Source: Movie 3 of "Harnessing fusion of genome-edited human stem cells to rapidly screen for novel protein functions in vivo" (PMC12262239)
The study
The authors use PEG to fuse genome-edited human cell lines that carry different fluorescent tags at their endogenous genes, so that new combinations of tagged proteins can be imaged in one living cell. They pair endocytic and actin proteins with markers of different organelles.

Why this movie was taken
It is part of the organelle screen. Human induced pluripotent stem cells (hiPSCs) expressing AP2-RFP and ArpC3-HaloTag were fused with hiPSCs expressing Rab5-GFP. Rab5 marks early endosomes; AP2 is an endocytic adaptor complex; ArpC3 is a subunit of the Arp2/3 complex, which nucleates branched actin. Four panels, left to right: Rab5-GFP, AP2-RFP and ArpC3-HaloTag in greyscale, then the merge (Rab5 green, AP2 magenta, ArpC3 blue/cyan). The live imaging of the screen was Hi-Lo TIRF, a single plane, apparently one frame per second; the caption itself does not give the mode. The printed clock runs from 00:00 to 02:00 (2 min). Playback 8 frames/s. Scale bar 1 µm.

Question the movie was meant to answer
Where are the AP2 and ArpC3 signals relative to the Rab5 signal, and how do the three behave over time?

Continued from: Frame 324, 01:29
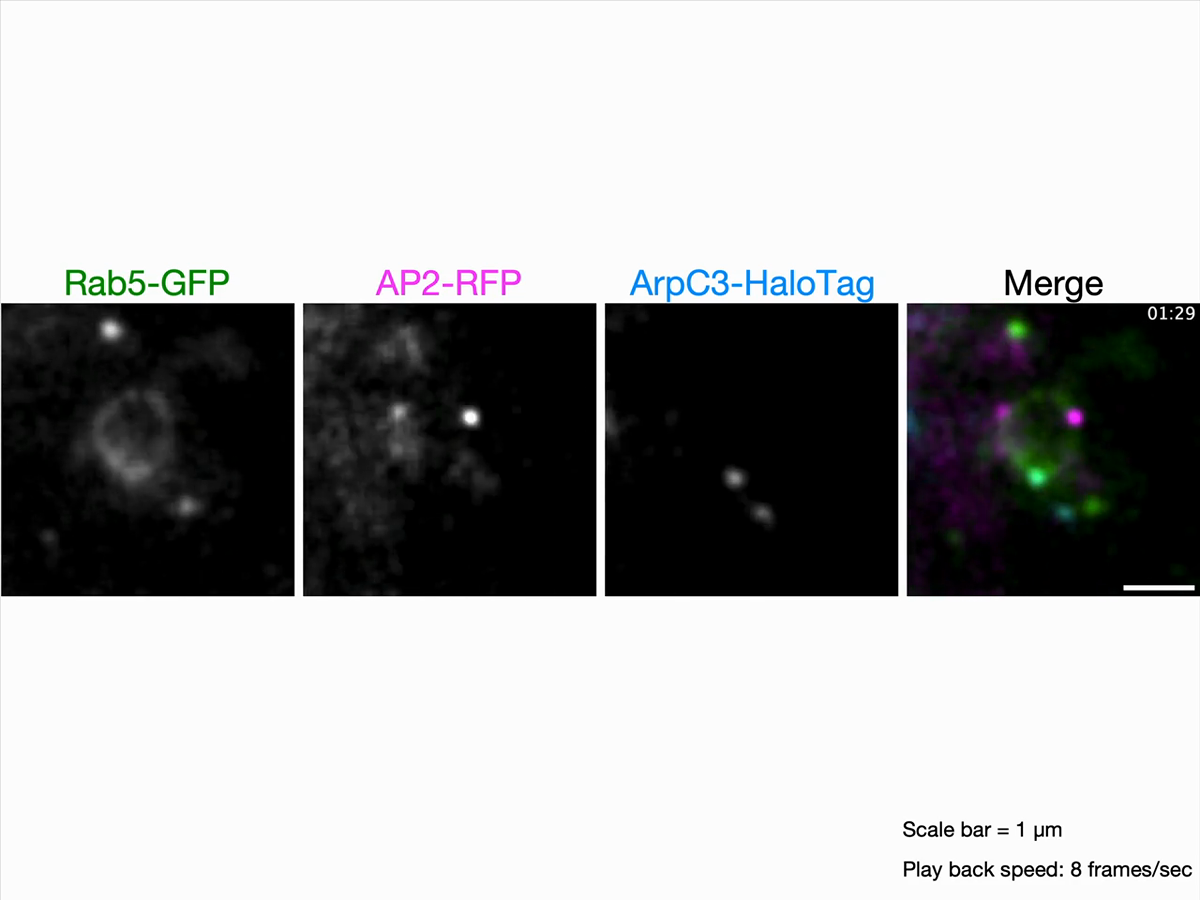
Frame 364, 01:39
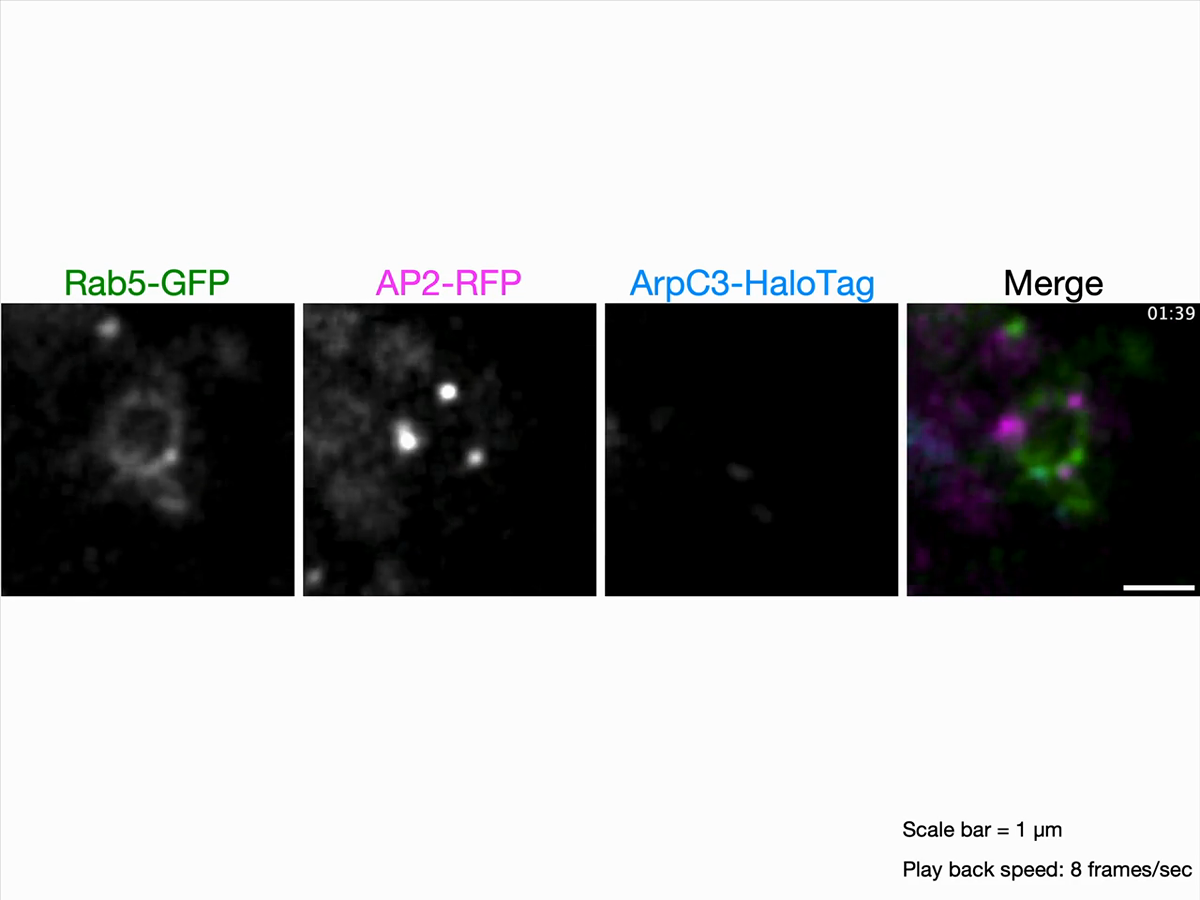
The small Rab5 endosome beside the large one becomes part of an elongated extension that appears to reach the large endosome's rim. From 01:34 its compact spot gives way to a streak and faint Rab5 fills the gap; by 01:39 it lies about 0.2 µm closer, and the large endosome itself has drifted roughly 0.1 µm toward it. Docking, early fusion or a tubule would fit, but no continuous membrane is resolved. Both ArpC3 patches stay nearby but dim together almost in place, so a depth change or bleaching is as plausible as actin disassembly.

AP2 again turns over on both flanks. The compact spot from 01:29 holds until 01:35, is lost into faint haze at 01:36–01:37 and returns by 01:38; the opposite one fluctuates, then enlarges. A compact Rab5 spot forms on the lower rim by 01:37 and climbs about 0.15 µm by 01:39. AP2 appears only then, about 0.3 µm behind it and close to where the Rab5 spot began, the reverse of the usual AP2-to-Rab5 order.

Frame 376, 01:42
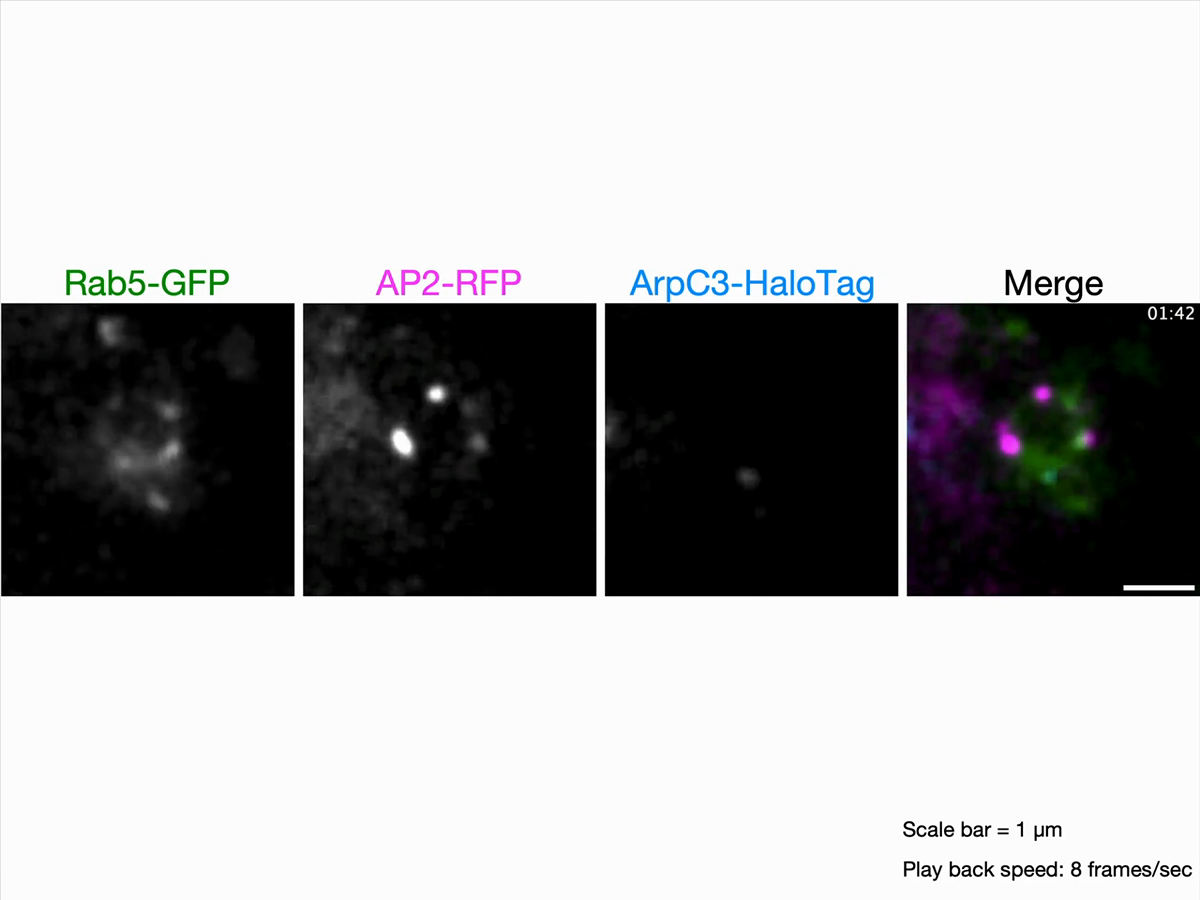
The large endosome's far flank now brings AP2 and Rab5 together more convincingly. The AP2 spot that appeared on the lower rim climbs about 0.5 µm along it in three seconds and stays bright, motion that fits a mobile coated vesicle held against the endosome better than a fixed pit. A compact Rab5 spot, lost into a smoother ring at 01:40–01:41, reappears at 01:42 within about 0.1 µm of this AP2. AP2 has not faded, so this is shared occupancy of one site, as when a coated vesicle reaches a Rab5-rich domain, and not a handover. The upper AP2 spot also travels, about 0.45 µm round the rim between 01:39 and 01:42.

Arp2/3 stays out of that encounter. The rim's ArpC3 patch dips at 01:40 and recovers by 01:41, ending about 0.7 µm away, while the second nearly vanishes, which suggests local actin turnover rather than bleaching alone. The opposite AP2 remains bright and elongated without ArpC3.

The small endosome becomes compact again and most of the Rab5 bridge fades by 01:41, so docking was brief at most and fusion is unsupported.

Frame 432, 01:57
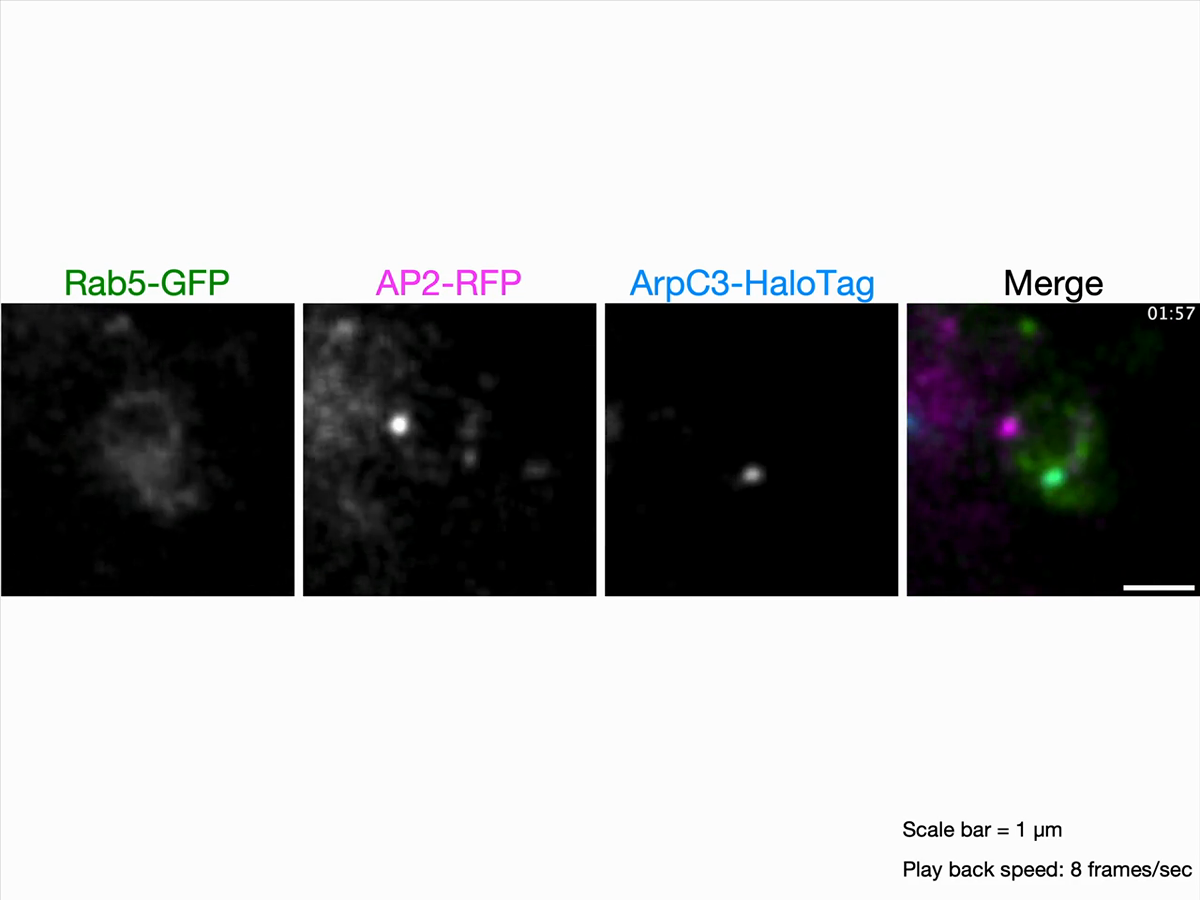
The large endosome briefly loses its branched actin, then rebuilds it at almost the same place on its Rab5-rich lower rim. ArpC3 weakens from 01:48, is near nothing at 01:53, returns at 01:54 and by 01:56 is more than twice as bright as at 01:42. The Rab5 ring stays at about the same level throughout. Local Arp2/3 turnover at a preferred site therefore fits better than depth change or bleaching.

AP2 remains uncoupled from this actin but twice shares a site with Rab5. On the far flank, the two still overlap at 01:45, and overlapping spots lie about 0.35 µm farther up the rim by 01:47, as if carried together; Rab5 then fades by 01:48 while AP2 stays. The near-flank AP2 rounds up and overlaps a Rab5 concentration at 01:50, and again Rab5 spreads away first. Neither is a handover. This AP2 shifts about 0.35 µm up the rim by 01:57, as a mobile docked vesicle might.

The far-flank and upper AP2 spots come close together by 01:46, then leave faint beads. A separate AP2 spot, bright at 01:50 without Rab5 or ArpC3, fades by 01:53, possibly a passing vesicle. The small Rab5 endosome blurs into haze; fusion is unresolved.

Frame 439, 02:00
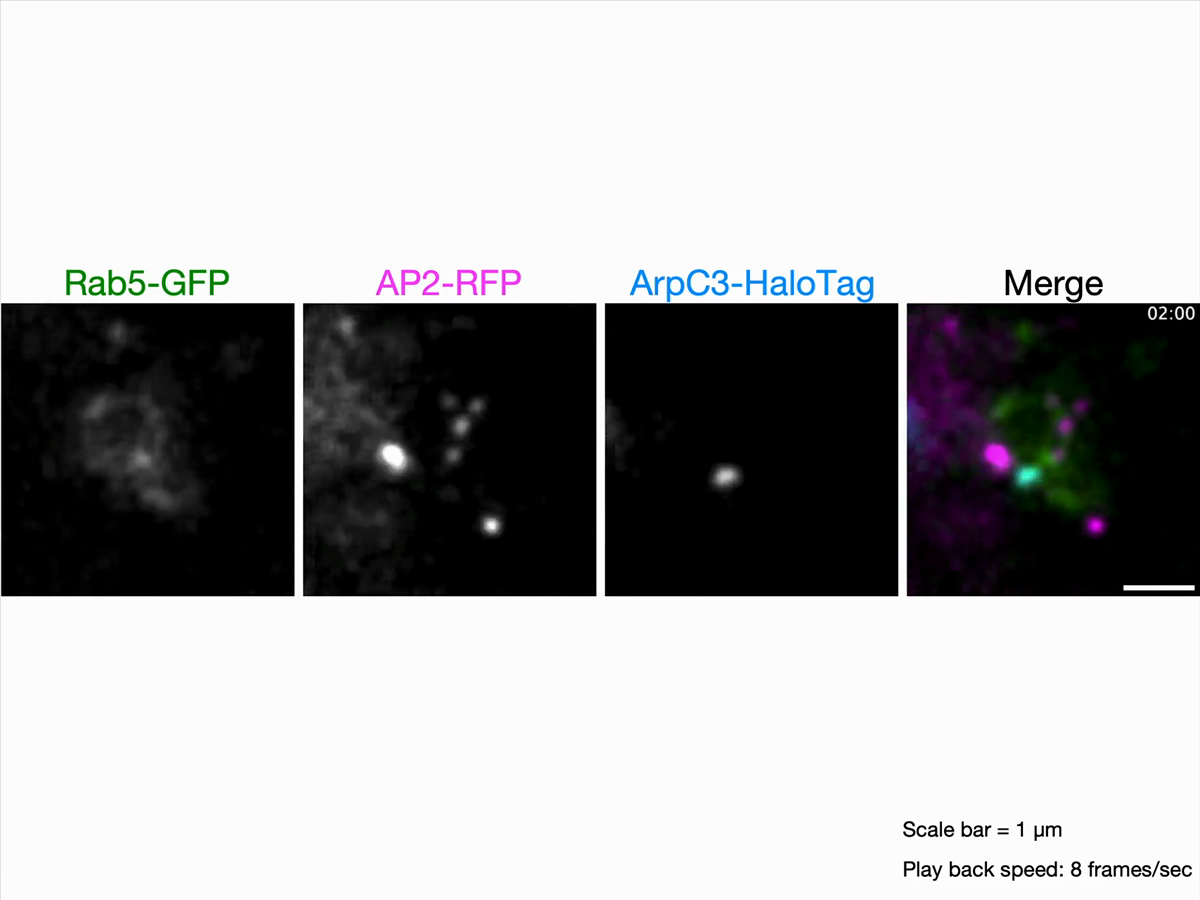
The large endosome shifts about 0.2 µm toward the near-flank AP2 spot between 01:58 and 02:00, and its branched actin goes with it. The ArpC3 patch moves about 0.3 µm the same way by 01:59, farther than the ring, so it probably also slides along the lower rim. The beaded AP2 chain on the far flank shifts similarly, by about 0.1–0.2 µm. Landmarks elsewhere, and the lower Rab5 extension, hold position, so this is not field drift. The shared movement favours endosomal actin and suggests that some AP2 is on or docked against this endosome, though not how it got there. Motor pulling or actin-driven pushing could each move it.

The near-flank AP2 reverses its climb, enlarging and closing from about 0.95 to 0.5 µm from ArpC3 without merging. Another AP2 spot appears beyond the lower Rab5 extension and brightens without Rab5 or ArpC3; it may be a coated vesicle or a pit.

The movie therefore ends with Arp2/3 at a recurrent Rab5-rim site and AP2 turning over around it. Neither follows a consistent AP2-to-Rab5 handover.

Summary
In this fused cell, an enlarged Rab5 early endosome, about 1.1 µm across, persists for two minutes while AP2 and Arp2/3 turn over at separate sites around it. In other work, AP2 builds clathrin pits and Rab5 acts after uncoating, while Arp2/3 makes branched actin at both pits and endosomes. Here ArpC3 starts as one patch on the large endosome's rim and another at a small Rab5 endosome (00:00). The rim patch moves in bursts, is gone by 00:24, reappears from about 00:28, switches sites around 00:48, and fades and returns near 01:20 and 01:53. Most of these patches lie on the lower rim. AP2 forms compact spots that last seconds to tens of seconds, mainly on the near flank until about 00:50, then mainly on the far flank from 00:55, and on both from 01:29. The small endosome's ArpC3 is lost by about 01:25 as a second site 0.4 µm away brightens. The large endosome shifts by about 0.15 µm around 01:00, drifts back by 01:39 and shifts again at the end, its ArpC3 and AP2 moving with it. Rab5 is dimmer by the end, possibly from bleaching or a depth change.

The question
The movie answers most of this. AP2 sits at discrete sites on the Rab5 rim: nearly all spots near the endosome lie 0.4–0.7 µm from its centre, at least one is there in almost every second, and none appears inside the ring. This rim position follows the endosome when it shifts. That favours coated vesicles docked on the endosome, or AP2 on its membrane, over unconnected plasma-membrane pits, which should also appear beneath the ring and stay put. The movie does not separate those two. ArpC3 forms one main patch slightly outside the Rab5 rim and moves with it at 01:00 and 01:59, which supports endosomal actin. AP2 and ArpC3 are usually about 0.5 µm apart and seldom coincide. Missing ArpC3 alone would not exclude pits, since about 30% of clathrin-mediated events in hiPSCs finish without detectable actin assembly [PMC9217951]. No consistent AP2-to-Rab5 handover appears: Rab5 peaks where AP2 vanishes at 00:50, but leaves first at 01:10 and 01:50, and precedes AP2 at 01:37.

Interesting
1. Branched actin repeatedly returns to the lower rim (00:28–00:48, 01:23–01:29, 01:54–02:00). This could be a stable sorting domain that reactivates Arp2/3; WASH forms discrete domains on enlarged endosomes [PMC3380866]. I am moderately confident of the recurrence, less of the cause. Tagging WASH and imaging in 3D, then depleting WASH or inhibiting Arp2/3, would test it.

2. AP2 spots travel along the rim, one by about 0.5 µm in three seconds (01:39–01:42), and meet Rab5 domains without being replaced by them. Coated vesicles may dock and roll there, or AP2 may assemble on the endosome. I am fairly confident of the endosome association, not of which. Tagged clathrin and dynamin, a plasma-membrane marker and fast volumetric or correlative electron microscopy would separate these.

3. The second ArpC3 patch splits into two lobes by 01:08; the one on the small Rab5 endosome fades while the one 0.4 µm away brightens by 01:29. Actin might be on an unlabelled tubule or carrier, or simply have assembled anew. My confidence is good for the switch, low for the mechanism. Retromer or SNX tubule markers with labelled cargo would test it.

